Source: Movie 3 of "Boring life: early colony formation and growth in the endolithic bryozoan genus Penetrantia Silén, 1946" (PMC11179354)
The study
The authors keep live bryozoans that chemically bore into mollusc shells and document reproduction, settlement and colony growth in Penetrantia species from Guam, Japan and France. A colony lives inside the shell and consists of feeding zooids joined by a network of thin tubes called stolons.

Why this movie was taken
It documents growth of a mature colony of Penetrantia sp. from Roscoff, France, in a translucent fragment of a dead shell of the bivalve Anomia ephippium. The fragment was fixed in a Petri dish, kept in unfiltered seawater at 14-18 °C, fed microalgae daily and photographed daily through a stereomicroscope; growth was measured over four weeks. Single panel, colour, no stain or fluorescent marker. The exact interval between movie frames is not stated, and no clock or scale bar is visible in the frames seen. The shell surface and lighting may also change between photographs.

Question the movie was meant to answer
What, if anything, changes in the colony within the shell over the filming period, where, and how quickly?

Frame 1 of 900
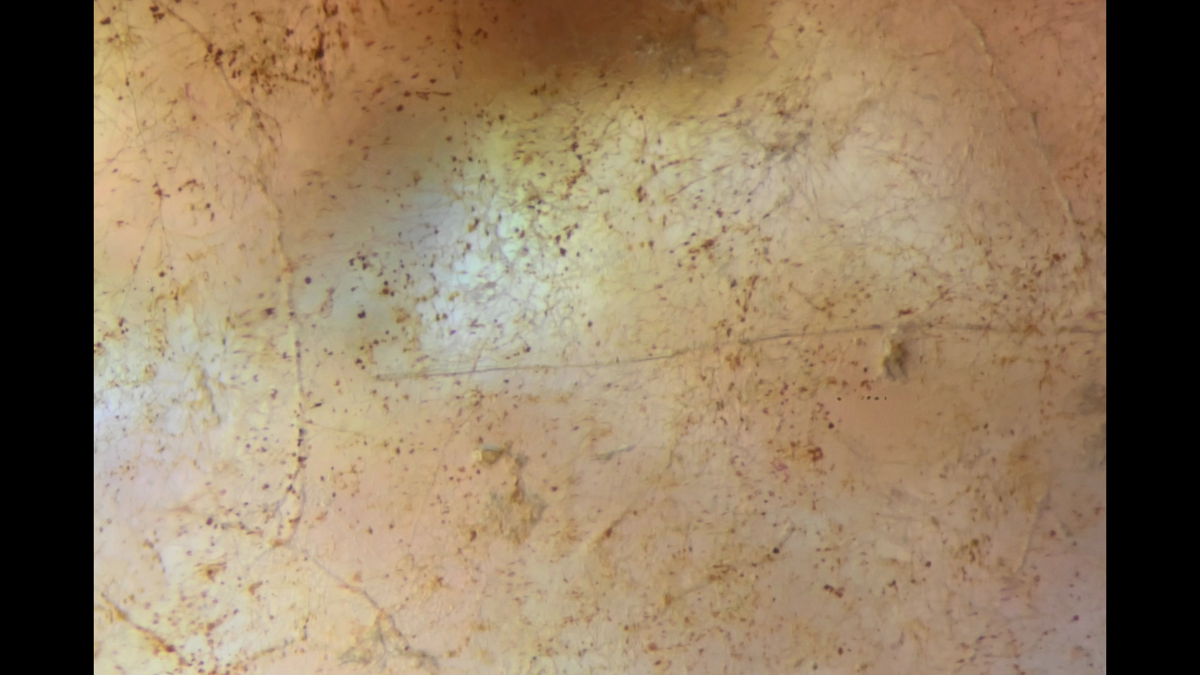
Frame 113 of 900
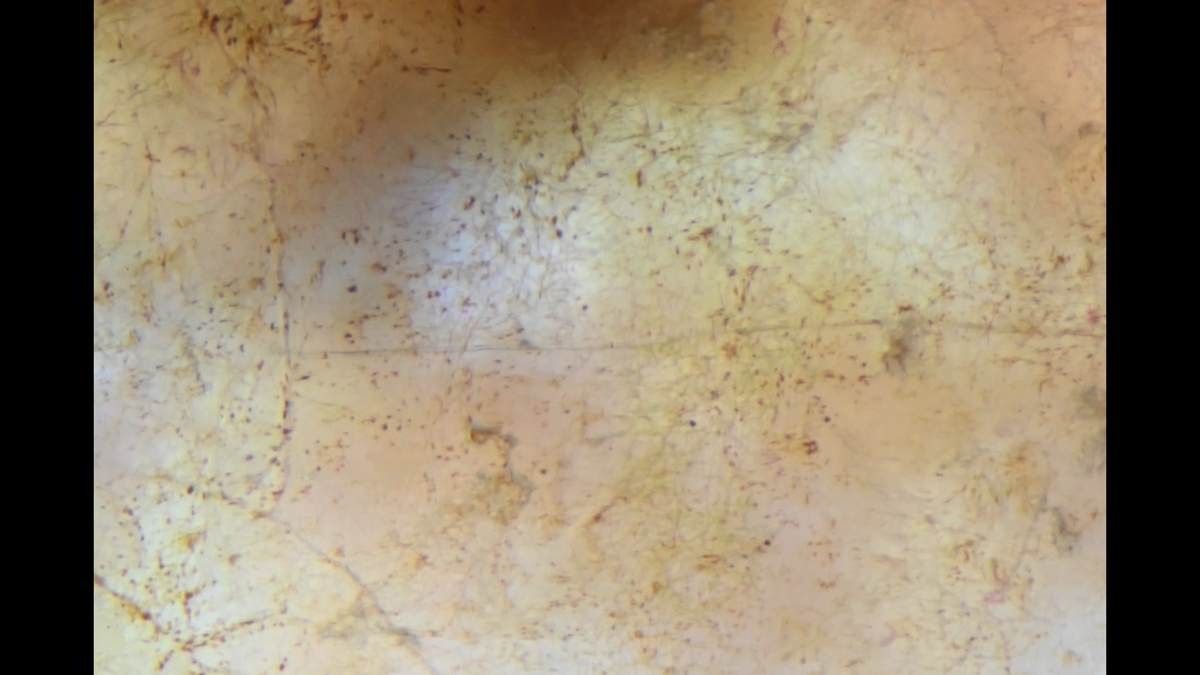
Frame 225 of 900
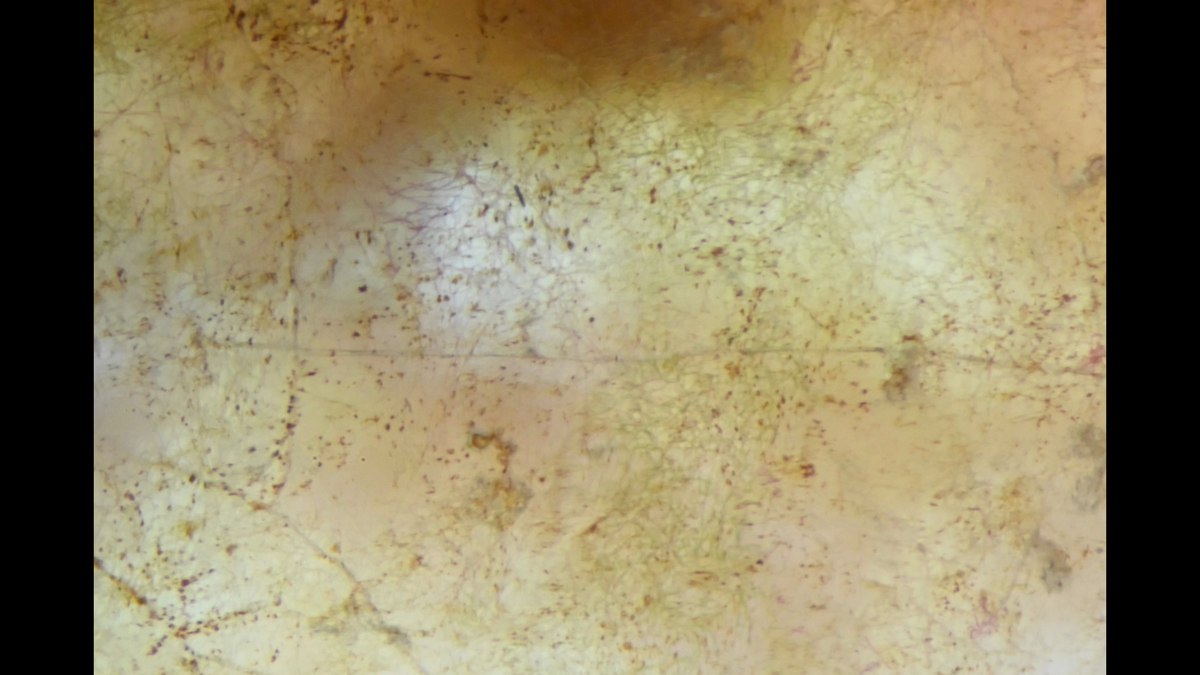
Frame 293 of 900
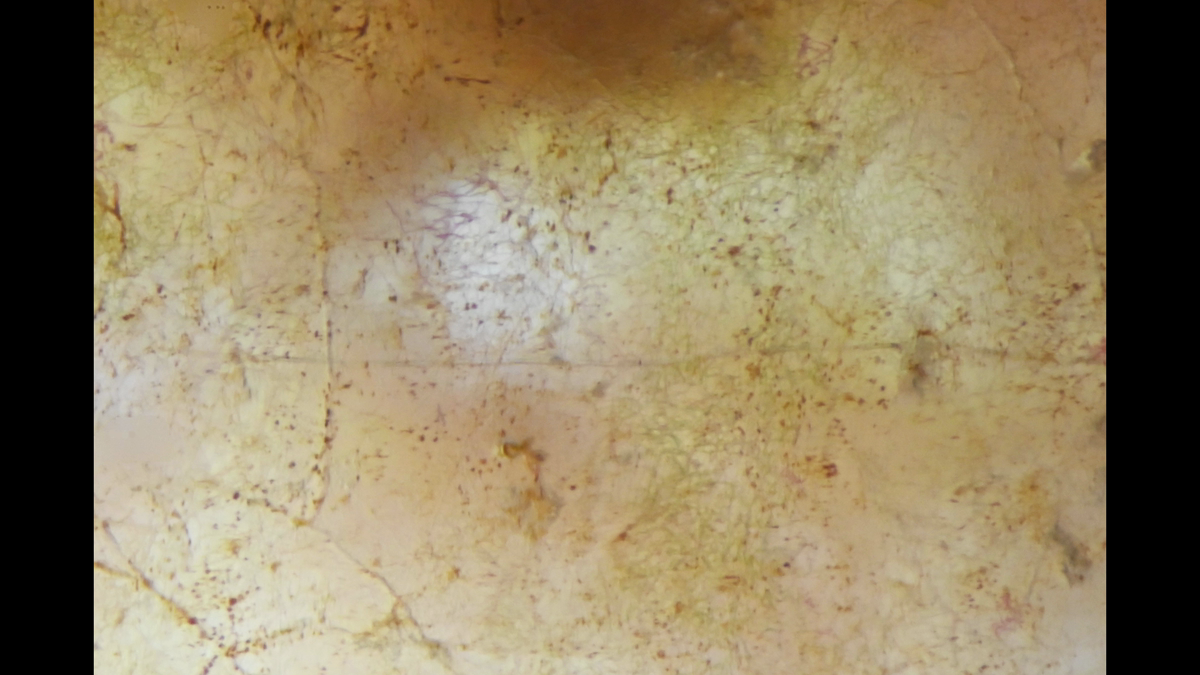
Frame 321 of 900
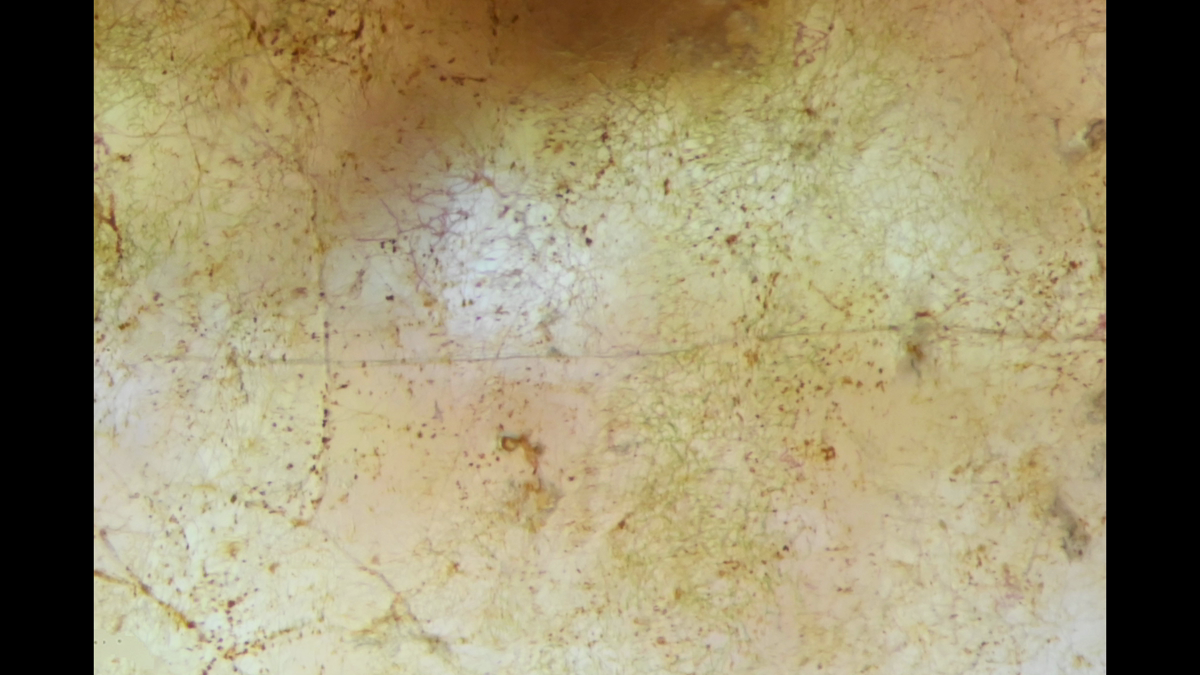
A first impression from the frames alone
Steady, straight stolon boring followed by an apparent lasting stop. Seen: the tip advances in each new photograph by about a quarter of the starting gap. It crosses the irregular line without turning, reaches about four gaps beyond it, and from about frame 517 its visible end holds place through roughly the last third of the movie. The earlier advance is uniform, so a change to no advance is more striking than a gradual decline. The fact that stolonate bryozoans grow at stolon tips is established. Inference: the tip could have switched to rest, been blocked, lost supply to developing zooids, or dived out of sight. The stop coincides with the filament mesh becoming dense in the same shell, but coincidence in time does not show cause.

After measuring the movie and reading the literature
Shell-boring stolon seems to stop abruptly
In one movie, one bryozoan tube tunnelling through a shell advanced by almost the same distance in each photograph for about 23 photographs; its visible end then stayed in one place for the last 18, which the paper reports only as slower growth in week four.

What cannot be tested comes first: the true tip inside the shell. That needs CT, a cast, or photographs further left. Everything here concerns one stolon in one movie and its visible end.

A Penetrantia colony spreads by thin stolons that dissolve their way through shell. The first reader saw one tip advance evenly and then stop, and the pixels agree. The movie is 42 held photographs, one a repeat. After registering shell speckles, the tip moves 17.4 px per photograph over the first eleven, crosses the irregular line and continues at similar pace, with a slightly lower last segment. From frame 517 the visible end stays within a few pixels of one place in 18 of 18 photographs. A sharp break at still 23-24 fits far better than two gradual slowdowns, even without the photographs in which the tip was near the frame edge.

Hiding is the main rival. The end lies at a patch of green mesh and only about 45 px beyond it is in frame. In that strip the line signal is at most 0.21 in all 18 photographs, whereas all 29 equally long pieces of known stolon reach 0.48 or more. A straight continuation at the same depth is therefore unlikely; a dive or a hidden turn is not excluded. Two rays from the end do strengthen late, probably algal filaments.

The paper's numbers fit a stop without stating one. Its principal stolon grew 279, 298, 263 and then 102 um per week, and a second stolon fell too. The authors describe a decrease and suggest suboptimal conditions. Scaled to their first three weeks and assuming daily photographs, my break predicts 104 um in week four, or 75-81 without the edge-affected photographs. So the published decline may average full-speed days and days of standstill. The authors shared the same view, so this is not independent proof.

The cause is untested. Mesh texture shows no step at the stop, though it could not be measured at the end itself beforehand; a bud grew while the tip ran at full pace. The second stolon's slowing favours a colony-wide influence, but that stolon was not found in frame. In the Guam movie, another species, the tip still extends at day 26.

Ceased growth is already mentioned for Immergentia from Roscoff, and the week-four decline is in Table 1. What remains new is the sharp shape and the standstill after the measured month: a modest refinement.

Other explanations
A) What happened to the tip.
1) It dived, turned or was hidden by mesh (about 22%). For: the end sits at the edge of a dense green patch; short bits of real stolon vanish too. Against: no straight continuation at detectable contrast; no new line on 120-240 degree rays, while a known growing tip raises its ray from 0.0 to 0.6. Against my reading: a 150 degree ray rises 0.5 to 0.96 and a 230 degree ray 0.15 to 0.58 by the last stills; the first was already present at still 23, and the second appears only from about still 31, so both are more like algal filaments, but this is not proven.
2) Gradual deceleration (about 6%). Against: AIC worse by 46 or more in every version. For: last slope lowest, stills 17-22 partly edge-limited.
3) Registration, duplicate still or retouching (about 2%). Smeared patches (stills 2, 14) and one duplicate exist, not at the resting tip.
B) Cause, if it stopped (none tested by experiment).
Colony-wide conditions: favoured, not shown. Algal block: mesh texture at the fixed patch rose mainly at stills 6-18 and was level 18-39, with no step at 23; but right at the end mesh could not be measured before still 23, and it is dense there, so a local block is not excluded. Diversion to a zooid: a bud appears at stills 2-3 and grows until about 25-29, while boring kept pace; no event marks still 23, but other zooids off-frame are unseen.

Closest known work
PMC11179354 (source, opened): evidently the same experiment; same week-four fall, in weekly bins. Left as new: day-scale shape (constant pace, then standstill) and the rest period after the measured month.
PMC11686985 (Immergentia, Roscoff, passages opened): growth of a primary cystid appendage 'slowed/ceased' in ancestrulae; some dredged ancestrulae and a small colony showed no growth over at least three weeks; inert shell pieces become overgrown with microalgae. Same kind of event in another boring genus; no tip-position time course in the passages read.
PMC7074784 and PMC4892489 were seen in searches only, not opened.

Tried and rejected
SIFT was unavailable; patch correlation replaced it. Single-step fits lock onto specks at stills 12-20 and fail at 18, 21, 22. The template fit is poorly constrained after the stop, often hitting its search limit, so the rest position comes from a check and the hinge was refitted with positions from both. A long-line filter found no second growing stolon, so synchrony could not be tested. A step in mesh density was sought and not found. Searches for stolon arrest gave no closer case.

